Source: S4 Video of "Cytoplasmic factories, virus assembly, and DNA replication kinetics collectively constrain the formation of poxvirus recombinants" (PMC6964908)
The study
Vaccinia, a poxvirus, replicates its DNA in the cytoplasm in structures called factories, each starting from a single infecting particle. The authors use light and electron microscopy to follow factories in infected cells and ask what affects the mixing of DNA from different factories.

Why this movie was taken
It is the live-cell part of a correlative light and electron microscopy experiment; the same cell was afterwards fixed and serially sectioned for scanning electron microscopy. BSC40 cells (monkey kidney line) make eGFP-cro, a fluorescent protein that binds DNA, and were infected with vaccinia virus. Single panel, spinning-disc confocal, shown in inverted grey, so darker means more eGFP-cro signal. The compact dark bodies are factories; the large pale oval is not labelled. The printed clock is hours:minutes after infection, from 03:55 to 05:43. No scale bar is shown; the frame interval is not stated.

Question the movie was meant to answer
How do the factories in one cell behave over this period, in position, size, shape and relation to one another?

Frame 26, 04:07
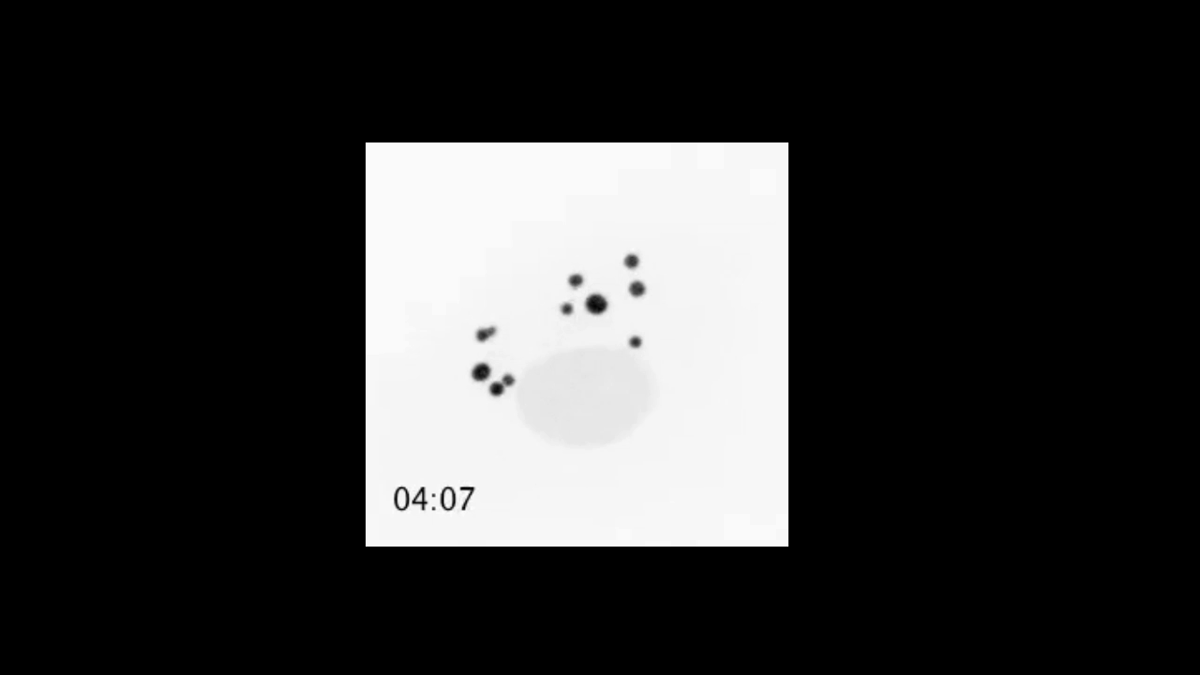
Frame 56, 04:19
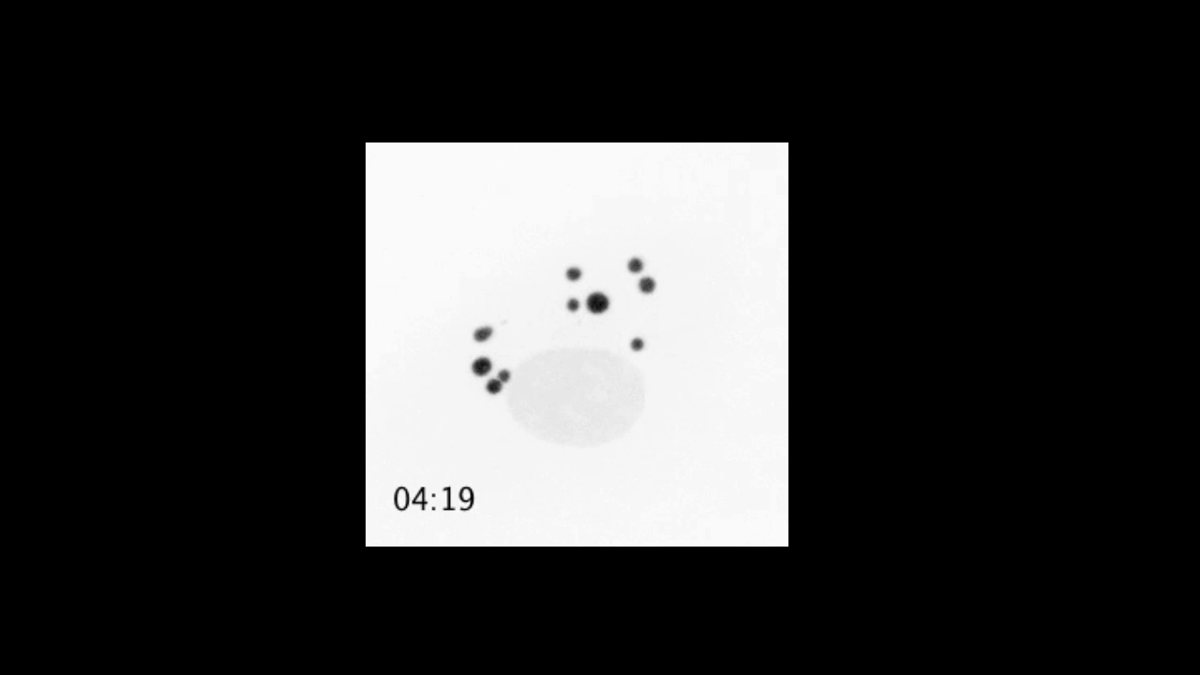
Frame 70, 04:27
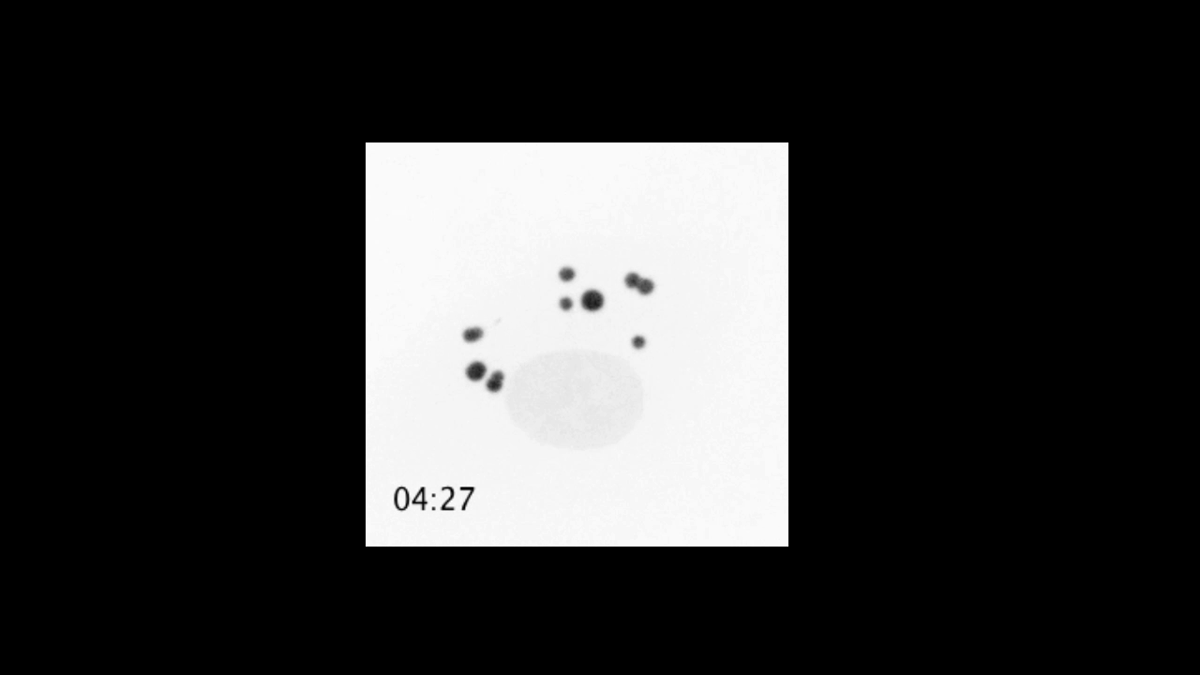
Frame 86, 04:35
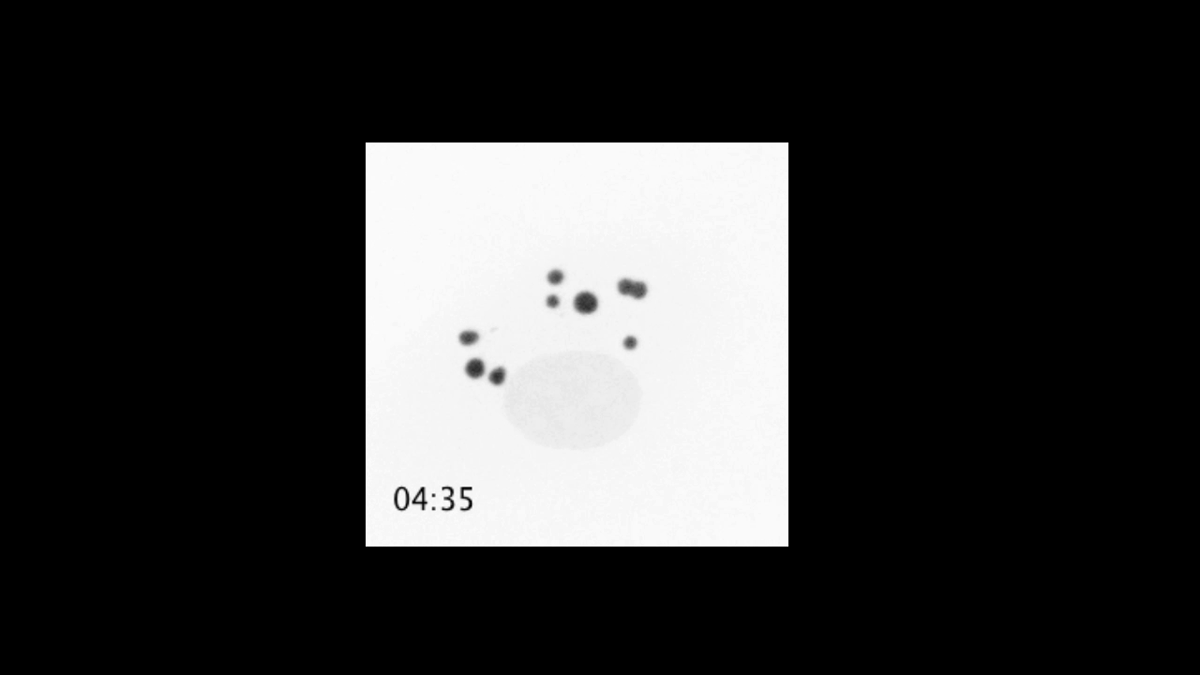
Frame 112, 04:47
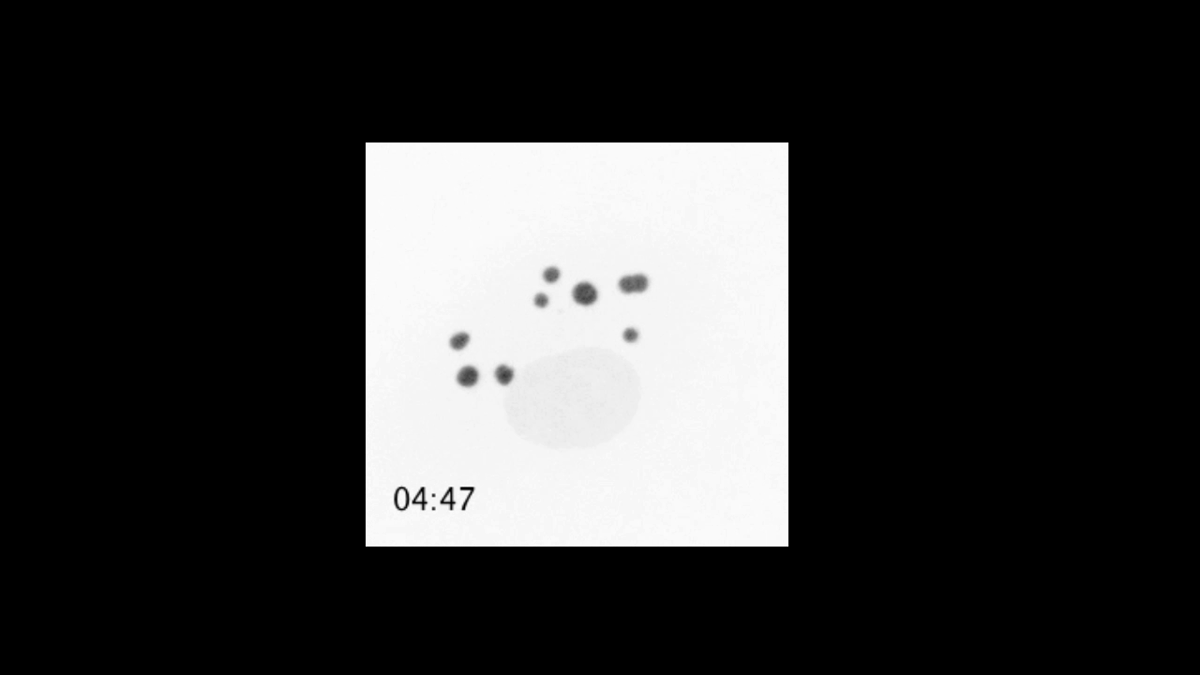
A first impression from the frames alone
A faint eGFP-cro fleck stays with the coalescing pair like a tethered satellite, then is reeled in or lost. Seen: soon after the faintest factory met its partner, a very faint fleck appears off that end of the pair. It stays at a roughly constant distance for about 20 minutes (04:19 to 04:39). Its direction turns with the pair's long axis as that axis swings from tilted to nearly level. By 04:43 it is closer and joined by a thin strand, and by 04:47 it is gone. Inference: a free particle would be unlikely to keep both its distance and its bearing, so a thin, mostly invisible link is plausible. That link could be a viral DNA thread left along the smaller factory's path, or both bodies held on one ER sheet or microtubule. Shortening just before disappearance would suit retraction of stretched DNA into the body. The notes list the fleck but not its turning with the pair.

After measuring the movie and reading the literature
A faint speck linked to merging virus factories
In one infected cell, a faint speck of DNA-binding label stayed about three micrometres from one merging pair of vaccinia DNA factories for about 20 minutes, with a thin strand joining them at 3 of 7 time points, before the gap closed and it vanished; a similar speck in a second cell could not be told apart from ordinary surrounding signal by an automatic test.

What is missing comes first. Nothing here shows that the strand is DNA, that it is under tension, or that it pulls the speck in. Those need raw stacks, faster imaging and markers, which I do not have. A null scan, run before resubmitting, also removed my earlier claim that a second cell repeats the finding.

What is seen: vaccinia factories are compact DNA bodies that touch and merge. Beside one merging pair, in one cell, a faint speck is the strongest non-factory feature at all seven time points from 4:19 to 4:43. It stands 25-29 px off, about 3 um by the Fig 8C bar, closes to 19 px at 4:43, and is gone at 4:47. Its bearing follows the pair's axis until 4:35, then leaves it, so the reader's turning claim holds for part of the series only.

The link is visible at three of seven time points, 4:23, 4:39 and 4:43, and lost in background at the other four. The same automatic criterion passes at 1 of 168 time points of the other factories in this cell, that one being a spike on another pair. The filled gap is therefore unlikely to be chance background, though the pair was chosen for having the speck. Staying close is not evidence of a tether, because another factory keeps station with the speck almost as well.

A second cell, S3, has a speck 26-31 px from one factory for eight time points, with signal in the gap at the last four and a tail in Fig 7B. But 23 of 75 other factory time points there pass the criterion, against 6 of 8 for this one. Some of those passes are not on the speck at all. S3 is a place to look again, not a repeat. S1 and S2 are undecidable.

The best reading, about even odds, is a thin label-bearing link that shortened into this pair. A separate small DNA body that drifted beside it and fused is the chief rival. Microtubules or ER, which the paper shows within factories, could hold either.

The paper does not mention the speck, and electron microscopy of this cell came an hour later and covers other factories. The nearest analogue opened is nucleocapsid ejection from rabies factories. One pair in one cell makes this a lead, not a behaviour of vaccinia factories.

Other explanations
(1) Separate faint DNA body (minor factory or incoming genome) that drifts beside the pair, then fuses: about 30%. For: free faint bodies are common in S1-S3; no link at 4 of 7 times; co-movement does not discriminate. Against: gap filled at 3 of 7 times; its light does not grow. A passing second particle in the gap could also fill it, and 4-min sampling cannot exclude that. (2) Label along a microtubule or ER strand holding both: about 15% as the cause; the source shows both inside factories (Figs 9, 10, 11), but not labelled by eGFP-cro and not at this site. (3) Compression, display or focus artefact: about 5%. Black single-pixel specks do occur, but look different; the fleck moves over 7 separate time points. Leaving focus at 4:47 cannot be ruled out.

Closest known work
Nearest: PMC6964908 (source, opened): microtubules and ER thread factories and may anchor them. New here: an eGFP-cro-labelled speck and intermittent strand outside one factory pair. PMC4985154 (opened at passages): live EGFP-cro imaging of factory fusion; searches for tether, thread, bridge, tail, satellite gave no match. PMC9415595 (opened at passages): review of collisions and mixing, none described. PMC5498545 (opened at passages): rabies Negri bodies eject punctate nucleocapsids that can stay near and fuse back; RNA virus, seconds timescale, no lasting strand in those passages. PMC7760631: abstract only. The group's 2010 factory-tracking paper was not found, so it remains unchecked and could contain this.

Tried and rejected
Axis-locking (r=-0.08 over all 8 points). Co-movement as proof of a tether: another factory does as well. S3 as a repeat: withdrawn after the null scan. With tips at least 10 px out, S3 target 2 of 8 and others 6 of 75 (my count), too few to claim; S3 masking of the nucleus failed at some times, so its background rate may be inflated, and broad halos or other real spurs also pass. A first version of the scan is discarded: its mask left out the S4 target pair, so its 0 linked of 21 had no positive control; its S3 count was 8 of 29. The corrected scan finds the S4 target. In S3, at 4:27, 4:30 and 4:45 the scan passed on short spurs 8 px out, and at 4:42 on a different direction (108 deg), not on the speck. Tips at 4:39 and 4:42 in a check were hand-picked. S1 and S2 showed no clear strand, but with no visible positive there this is not absence. Later central flecks in S4 were seen but not tracked.

